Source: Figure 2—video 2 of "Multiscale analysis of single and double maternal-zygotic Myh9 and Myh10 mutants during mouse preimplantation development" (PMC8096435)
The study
The authors remove the non-muscle myosin II heavy chains MYH9 (II-A) and MYH10 (II-B), singly or together, from mouse embryos, and film development up to the blastocyst to test what each contributes. "Maternal-zygotic" (mz) means that both the product supplied by the egg and the embryo's own gene are removed.

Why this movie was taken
It is the short-timescale part of a nested time-lapse, in which each embryo was also filmed every 30 min over about two days. Live embryos in culture at 37°C, around the time of the 8-cell stage, one per panel: wild type (top left), mzMyh9 (top right), mzMyh10 (bottom left), mzMyh9;mzMyh10 double mutant (bottom right). Greyscale images with no fluorescent marker, 20x objective. The zona pellucida is the coat encapsulating each embryo. One image every 5 s; the printed clock runs from 0 to 600 s. Scale bar 20 µm.

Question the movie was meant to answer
What movements do the cells make over seconds to minutes, and do these differ between the four genotypes?

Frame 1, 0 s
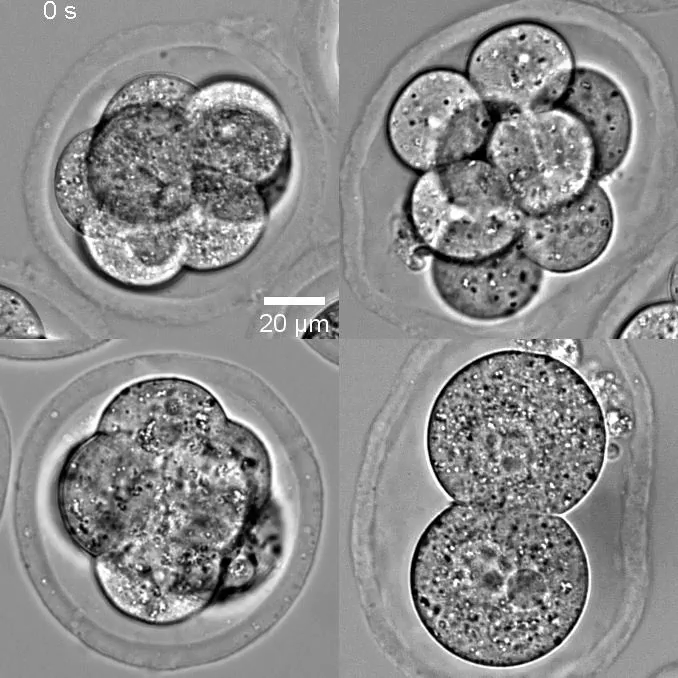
Each embryo is a cluster of blastomeres inside its zona pellucida. Beneath each membrane lies an actomyosin cortex, where non-muscle myosin II pulls on actin filaments to create surface tension. From the 8-cell stage, this tension, lowered at cadherin-based contacts, pulls cells together in compaction. Other work shows that mouse blastomeres also send periodic waves of contraction around the cortex, each lasting one to two minutes, so 5 s sampling should resolve them. The movie asks whether MYH9 or MYH10 powers such movements, and whether either can substitute for the other.

A single frame shows only the mechanical state. Wild-type blastomeres adhere and overlap but still bulge, so compaction looks partial. The mzMyh9 cells are nearly spherical and meet over small contacts with gaps between them, as expected if contractility is too weak to spread contacts. The mzMyh10 cells press closely together and their boundaries are hard to follow, suggesting more advanced compaction, although timing could differ between embryos.

The double mutant has only two blastomeres, each far larger than an mzMyh9 cell and joined at a narrow-angled contact. Earlier cytokinesis has probably failed, since myosin II drives the cleavage furrow, but a simple delay cannot be excluded here.

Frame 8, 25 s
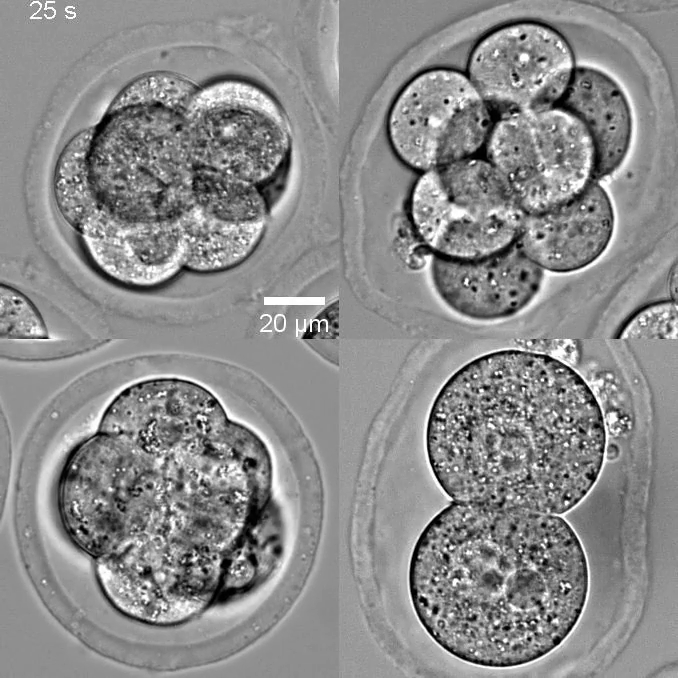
Wild-type blastomeres are already reshaping their free surfaces, probably because cortical tension is uneven from moment to moment. The peripheral cell beneath the wedge-shaped, inner-facing cell bulges outward by about 0.6 µm, and the wedge cell's free end and the left peripheral cell by about 0.4 µm, while the topmost cell's shoulder draws in slightly. Neighbouring surfaces move different ways, so this is not one shift of the whole embryo. The mzMyh9 and double-mutant surfaces move by 0.2 µm or less. Because this window covers only a fraction of a one-to-two-minute cycle, it cannot show whether any genotype lacks contraction waves.

Granules rearrange within cells in all four embryos, most noticeably in mzMyh10. They do so even in the double mutant, so granule movement does not require either myosin; it probably reflects thermal motion and transport by other motors, although slight focus changes can also alter how granules look.

The double-mutant blastomeres keep their smooth round outlines and sharp contact angle, and rounded, nucleus-like structures persist inside them. They are probably in interphase, so the notch between them is a settled cell–cell contact, with no sign of an advancing cleavage furrow.

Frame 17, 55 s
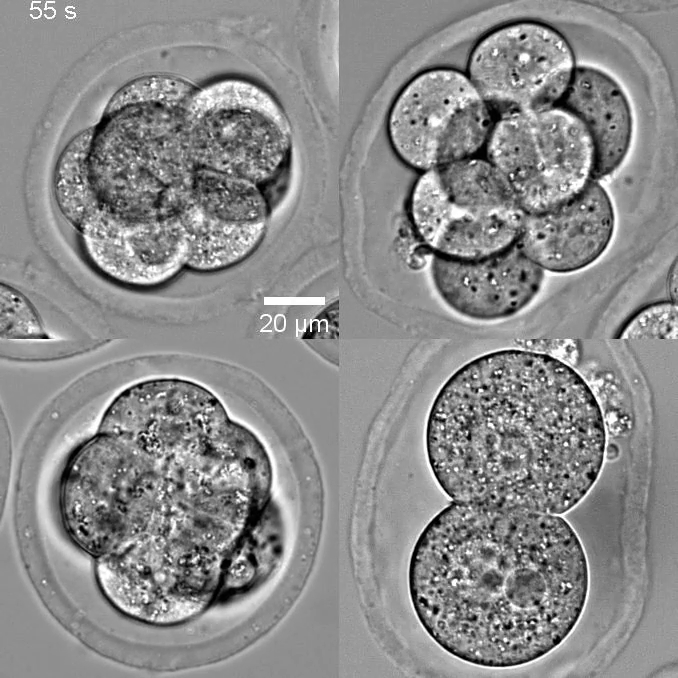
Wild-type blastomeres reverse one of their first shape changes, as expected if local cortical tension rises and falls. The peripheral cell beneath the wedge-shaped cell, which bulged until about 35 s, flattens its free surface by roughly 0.4 µm by about 60 s, while the upper peripheral cell behind the wedge cell's neighbour moves outward by a similar amount. The edges where inner-facing cells overlap also grow sharper, especially around the wedge cell, so slight tilting through the focal plane may contribute. No deformation clearly travels around a cell.

The mzMyh9 cells keep their round outlines and small contacts. In mzMyh10, vesicles and granules keep rearranging, and the left and right cells both draw their free surfaces in by about 0.4–0.5 µm. Opposite sides retreat together, so the embryo is not simply sliding; weak contraction is possible. With 55 s recorded, a strong, fast wave should have begun to show, but slower or weaker ones would not.

In the double mutant's lower cell, a round nucleus-like body has become sharply outlined beside a smaller, darker one. This supports interphase, and if both are nuclei, it would favour failed cytokinesis over simple delay.

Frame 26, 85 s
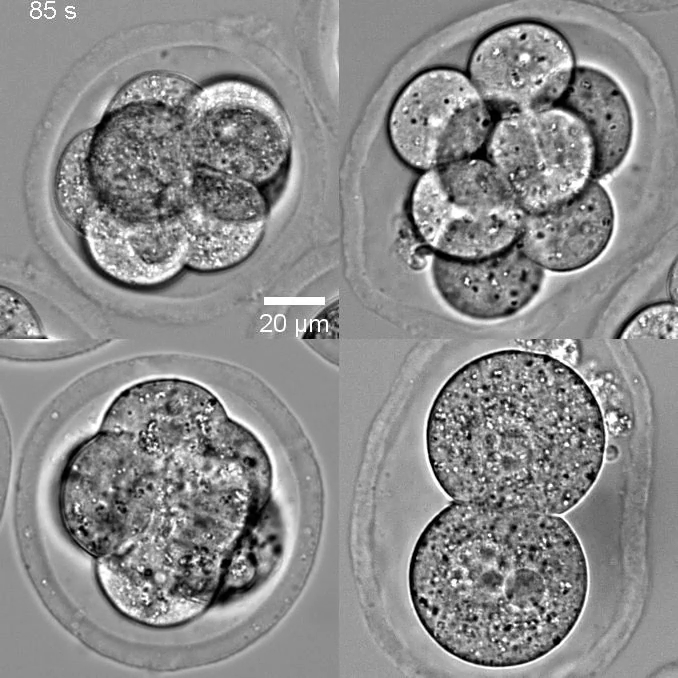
Wild-type blastomeres now show a clear shape change at an inner contact, probably a pulse of cortical tension. The large overlapping cell gains a rounder, more continuous border, and the cell beside the wedge-shaped one rounds along its lower edge as the wedge cell's upper side flattens by about 0.4 µm. These changes build over about 20 s and persist, unlike flicker, and the embryo's overall outline barely alters. Tightening of one cell's cortex would round it and push on softer neighbours. This fits the timing of periodic contractions, but no full cycle or travelling wave is visible, and cells tilting through focus could contribute.

The mzMyh9 blastomeres keep their outlines and contacts. In mzMyh10, the lower cell's free surface moves outward by about 0.6 µm while the left and right surfaces barely move, so its borders are not still. After 85 s this hints at weaker surface activity than wild type in mzMyh9, but is too short for a firm comparison.

The double-mutant cells hold their shape, and the nucleus-like body persists with its rim still visible, which still suggests interphase.

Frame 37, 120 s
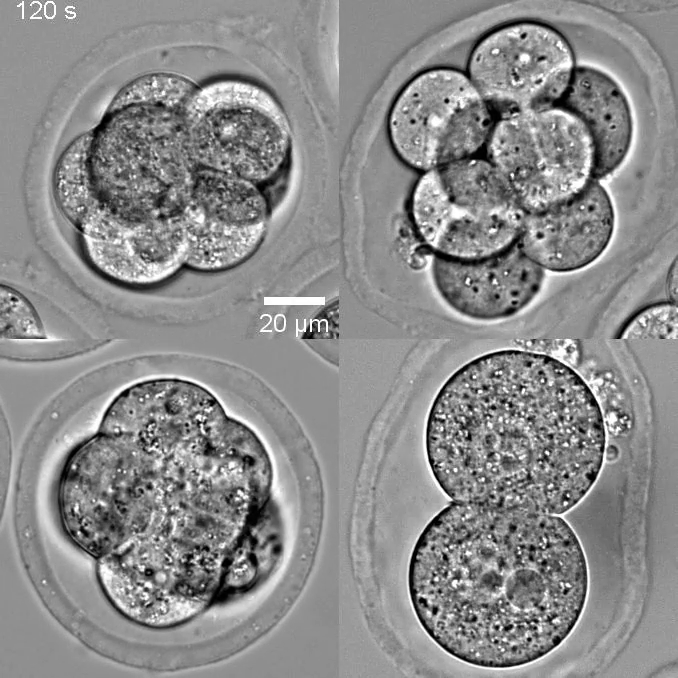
Wild-type blastomeres now reverse the shape change of the previous interval, which strengthens the case for pulsed cortical contraction. The wedge-shaped cell, flattened at 85 s, gradually domes upward again, and its neighbour's rounded lower border gives way to a more oblique one. A tension pulse relaxing in the neighbour, or tightening in the wedge cell, could cause this exchange; outlines alone cannot tell which cell drives it. Flattening and recovery within about a minute fit the known periodic contractions, but one swing does not establish a rhythm, and no wave clearly circles a cell.

The mzMyh9 blastomeres still show no comparable movement after 120 s, so fast pulses of wild-type size are probably reduced or absent there. In mzMyh10, vesicles keep shifting while the borders barely move. The double-mutant cells stay round, with their contact angle unchanged and nucleus-like bodies intact. Slow or weak pulses remain possible in all three mutants.

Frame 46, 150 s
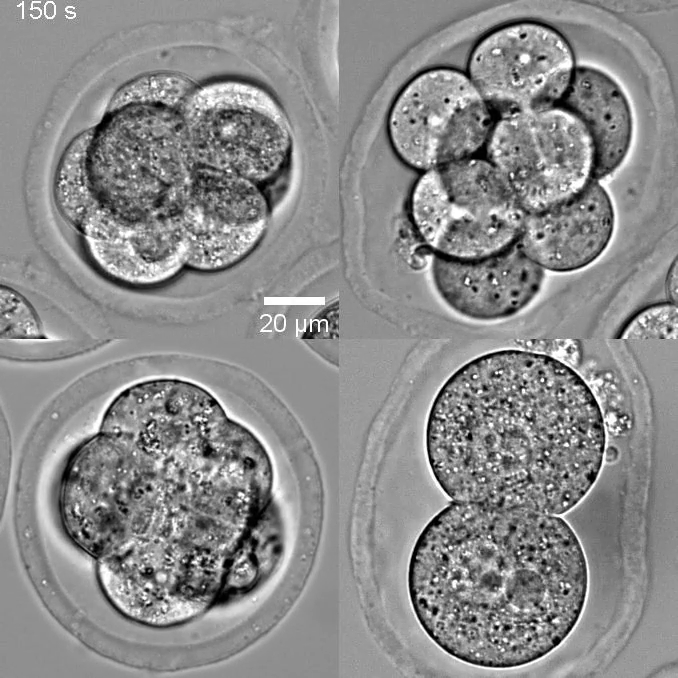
Wild-type blastomeres continue small, local shape changes, and the largest are now in the two lower peripheral cells. Each draws its free surface in by about 0.5 µm, while the wedge-shaped cell between the inner cells keeps rising and pushes its free end out by about 0.3 µm, to a peak near 145 s. Local tightening of the lower cells' cortices could produce this, and the wedge cell's advance could be its own relaxation or a push from its neighbours; outlines cannot separate these. For the cell beneath the wedge, this is the second retreat, about 90 s after the first, within the range known for periodic contractions. No wave clearly circles a cell.

The mzMyh9 blastomeres keep their round outlines and small contacts. In mzMyh10, granules and vesicles rearrange and the left cell's free surface draws in by about 0.3 µm. The double-mutant surfaces and notch are steady; the larger nucleus-like body blurs slightly but remains in place, more consistent with focus than with nuclear breakdown. At 150 s, wild type still shows the clearest surface movement, from one embryo per genotype.

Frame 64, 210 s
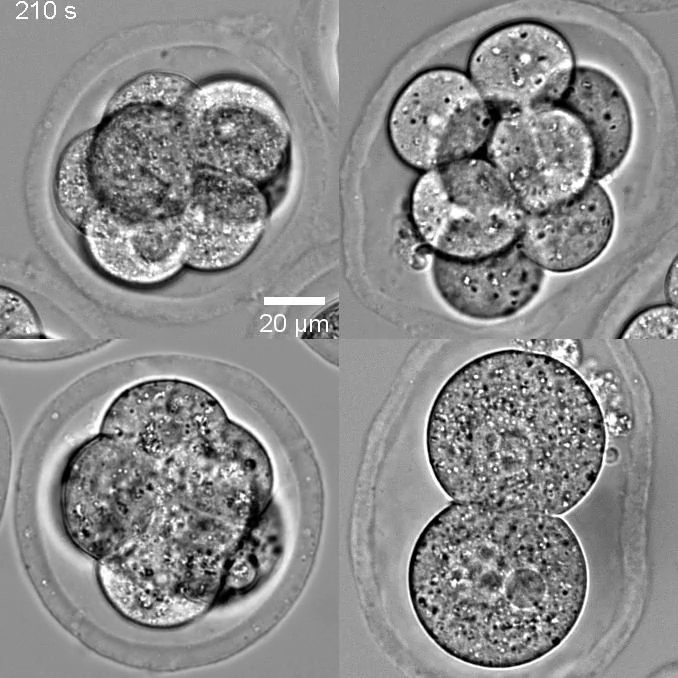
Wild-type blastomeres are again trading shape with one another, as expected if cortical tension rises and falls locally. The wedge-shaped cell flattens and draws its free end in around 170–175 s, then domes and pushes out again by 210 s; its lowest points are now about 85 s apart. The peripheral cell beneath it moves outward by about 0.3–0.4 µm until about 200 s and then starts back, and the upper peripheral cell widens slightly outward near 175 s. Each surface therefore turns at its own time, which argues against the whole embryo sliding. That spacing fits the known one-to-two-minute contractions, but two swings are only suggestive of a rhythm, and cell tilt could contribute.

The mzMyh9 blastomeres keep their outlines and contacts while granules shift inside, so the contrast with wild type is holding. In mzMyh10, outer borders move by only a few tenths of a micrometre, too little to call a pulse.

In the double mutant, the lower cell's nucleus-like body sharpens again and a similar one is visible above. Both cells thus remain probably in interphase, with no sign of furrowing.

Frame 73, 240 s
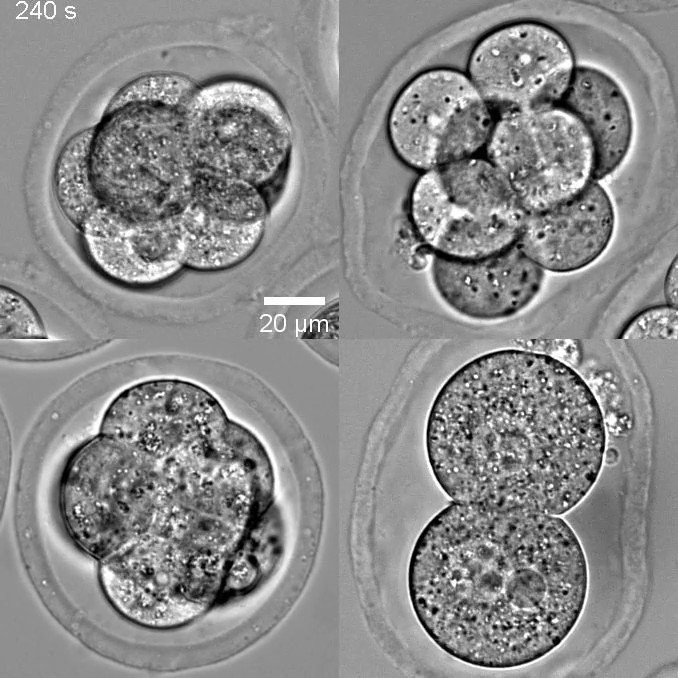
Wild-type blastomeres go through another swing in their balance of cortical tension. The wedge-shaped cell, domed at 210 s, flattens again: its upper border sinks by about 0.5 µm to a low near 235 s and its free end draws in by about 0.7 µm, while its upper neighbour rounds down over it and draws in on its own free side by about 0.3 µm. The topmost cell's shoulder also draws in. Low points near 90, 175 and 235 s support repeated pulses at about 60–85 s, as expected from cycles of myosin activation and relaxation. Several cells may be pushing on one another, and cell tilt could still contribute.

The mzMyh10 cells hold their outer outlines, although the inner borders of the right-hand and lower cells become clearer as granules shift. This could be slight internal movement or focus. The mzMyh9 and double-mutant surfaces remain steady, so pulses of wild-type size still appear only in wild type.

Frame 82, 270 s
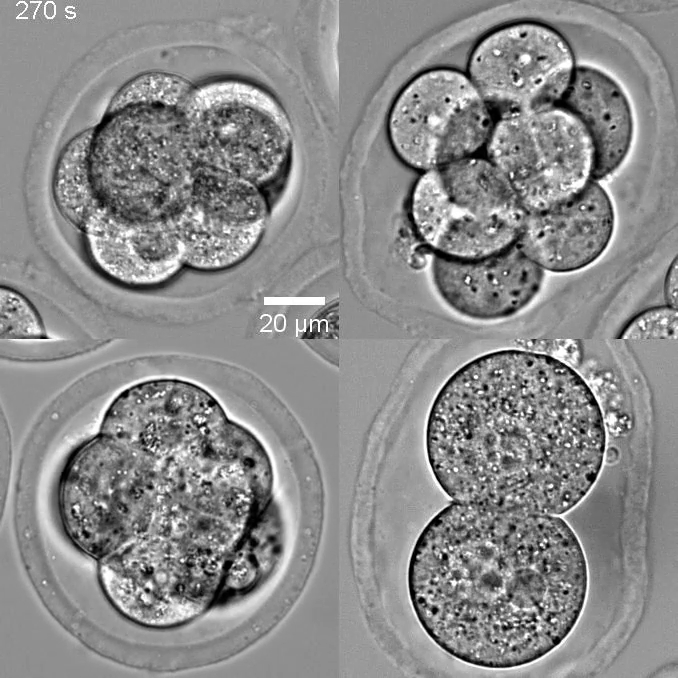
Wild-type blastomeres reverse their last tension swing. The wedge-shaped cell, flattened at 240 s, regains height and pushes out slightly at its free end, mostly after about 255 s, while the lower border of its upper neighbour retreats and becomes oblique again. Going from domed at 210 s to flat and back takes about 60 s, within the range known for periodic cortical contractions. The same pair of cells repeating this exchange makes steady drift or a single rearrangement unlikely. Probably myosin activity builds and then relaxes in one or both cortices, with cytoplasm shifting inside each cell, though outlines cannot show which cell leads. The lower peripheral cell next to the large overlapping cell also draws in its outer shoulder slightly, so the changes are not confined to the pair.

In mzMyh10, the recently clearer inner borders fade again, favouring focus or granule movement over a lasting contact change; its left cell may bulge slightly, by less than a micrometre. The mzMyh9 and double-mutant surfaces show no comparable cycle.

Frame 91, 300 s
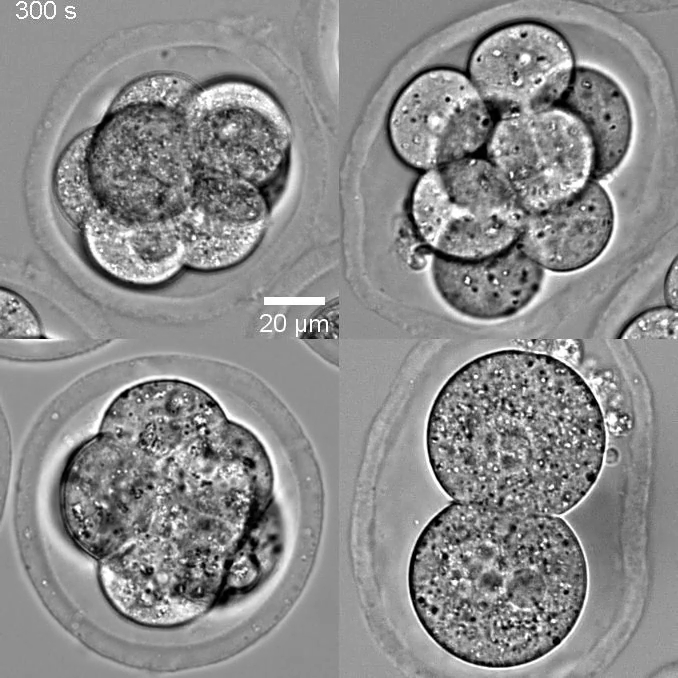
Wild-type blastomeres swing back once more, so the change at the contact between the wedge-shaped cell and its upper neighbour is now clearly repeating. The wedge cell flattens, mostly after about 285 s, as its neighbour's lower border rounds down over it, and the border is still sinking at 300 s. With the last low near 235–240 s, the cycle lasts at least 60 s, within the known range for periodic contractions. The topmost cell shows an even larger movement, its shoulder drawing in by about 0.6 µm, and the lower peripheral cell next to the large overlapping cell retreats slightly. Probably each cortex contracts and relaxes while neighbours absorb the displaced volume.

In mzMyh10, the left cell's slight bulge draws back by about 0.3 µm and the inner borders sharpen again, as at 240 s. This recurrence weakens my focus-only explanation: weak pulses, probably powered by the remaining MYH9, are possible, so pulsing may not be confined to wild type.

The mzMyh9 and double-mutant cells keep their outlines and contacts, with no comparable cycle after 300 s.

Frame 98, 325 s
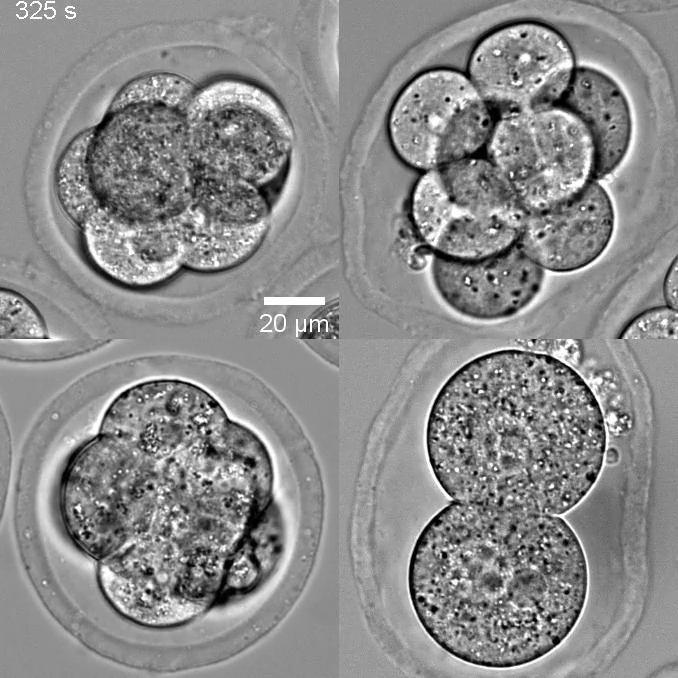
Wild-type blastomeres reach the low point of the wedge-shaped cell's cycle and only begin to reverse it. The wedge cell's upper border sinks a little further, to a low near 315 s, about 80 s after the previous one, and its free end stays put. Several other surfaces move at the same time but in different directions: the topmost cell's shoulder returns outward by about 0.4 µm, the cell beneath the wedge reaches an outward peak near 310 s, and the left peripheral cell draws its free edge in by about 0.5 µm. Probably several cortices are contracting and relaxing together, with some of the motion passed from cell to cell.

In mzMyh10, the inner borders fade again as granules rearrange, but the right-hand cell's free surface moves outward by about 0.4 µm. This keeps weak pulses possible there, although the embryo may also be shifting slightly inside its zona. The mzMyh9 and double-mutant cells keep their outlines and contacts. The double mutant's nucleus-like bodies remain in place, with a slightly softer rim in the lower cell.

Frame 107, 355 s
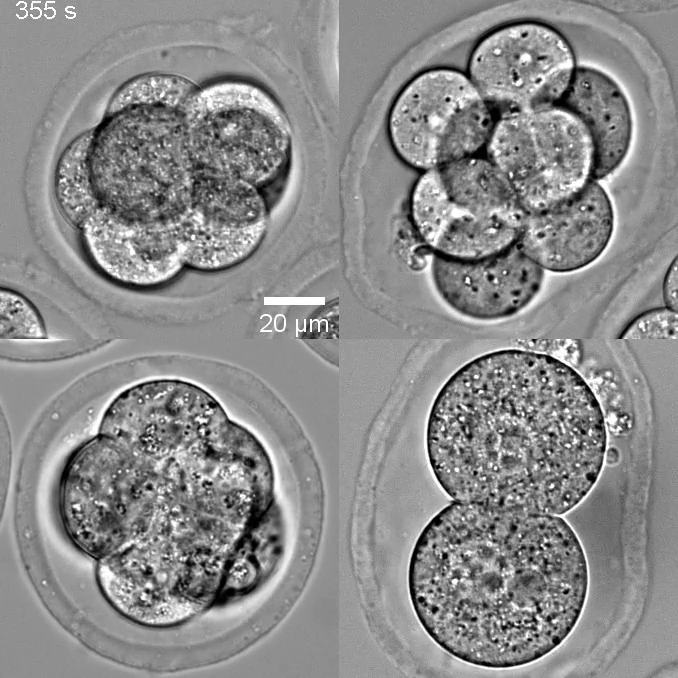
Wild-type blastomeres now move most at the embryo's outer edge. The topmost cell's shoulder bulges outward by about 0.4 µm, to a peak near 350 s, and the left peripheral cell returns outward by a similar amount, reversing its earlier retreat, while the cell beneath the wedge draws in slightly. The wedge-shaped cell itself changes by less than 0.2 µm: its upper border lifts a little by about 345 s and then begins to sink again. Pulses of cortical tension therefore vary in size from cycle to cycle, probably because each cell is also loaded by its neighbours; tilt could hide part of the change.

In mzMyh10, the left cell's inner border sharpens again, the left free surface moves outward by about 0.3 µm and the right-hand surface draws in by about 0.5 µm. Both shifts point the same way, so the embryo may be moving slightly as a body, although weak MYH9-driven pulses could produce that too.

The mzMyh9 and double-mutant cells still show no comparable surface cycle, and the double mutant's notch does not deepen. The rim of its lower nucleus-like body continues to soften.

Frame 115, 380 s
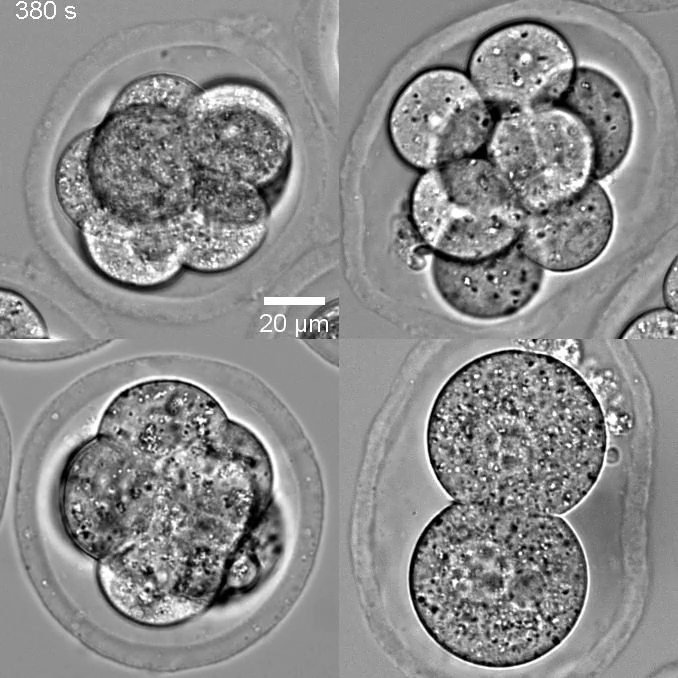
Wild-type blastomeres pass through another low phase of the wedge-shaped cell's cycle. The wedge cell stays flattened beneath its upper neighbour, with a low near 380 s, about 65 s after the one near 315 s, and its free end draws in by about 0.2 µm. The larger movements are around it. The topmost cell's shoulder, which had bulged, draws in by about 0.9 µm, probably through local cortical tightening, while both lower peripheral cells push outward by about 0.4–0.5 µm. These opposite movements suggest that the cells pulse at different times or displace one another, although tilt could contribute.

In mzMyh10, inner borders shift in clarity and the right-hand cell's free surface moves back outward by about 0.3 µm, so weak pulses remain possible. The mzMyh9 cells keep their shapes and contacts. The double-mutant cells keep a steady notch; the rim of the lower nucleus-like body is now clearly fainter, although granules nearby stay as sharp as before, so a general loss of focus does not explain it well.

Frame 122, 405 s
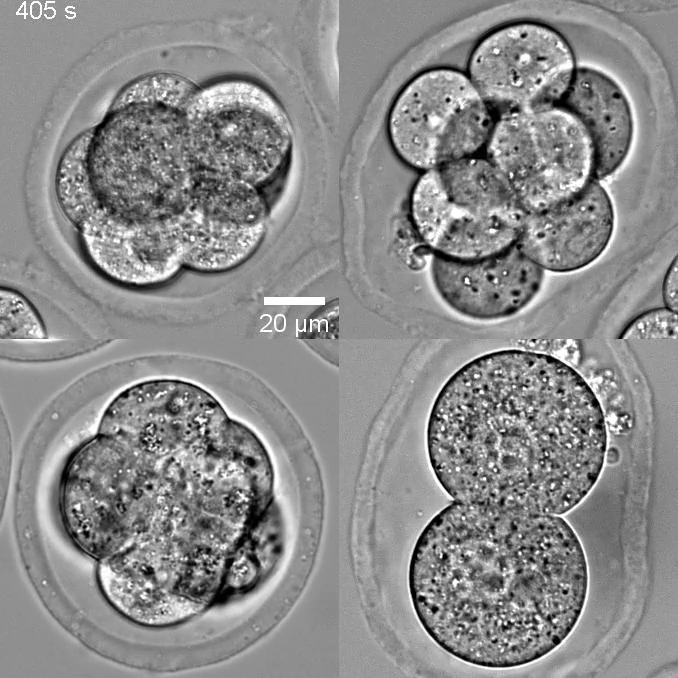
Wild-type blastomeres keep redistributing tension, and the wedge-shaped cell is now turning. Its free end is most drawn in near 390–400 s, and its upper border has begun to lift by 405 s. The upper neighbour draws in its free side by about 0.3 µm while the upper peripheral cell behind it pushes outward by about 0.6 µm, the largest change of this interval. The neighbour's contraction could displace the cell behind it, or the two could be pulsing in opposite phase on their own. The large overlapping cell's upper edge advances slightly beneath the topmost cell; rolling through focus could contribute.

In mzMyh10, an inner border in the right-hand cells grows clearer and vesicles shift, but outer outlines hold, leaving weak pulses unproven. The mzMyh9 and double-mutant cells show no surface cycle, although their granules keep moving. The double mutant's lower nucleus-like body stays faint.

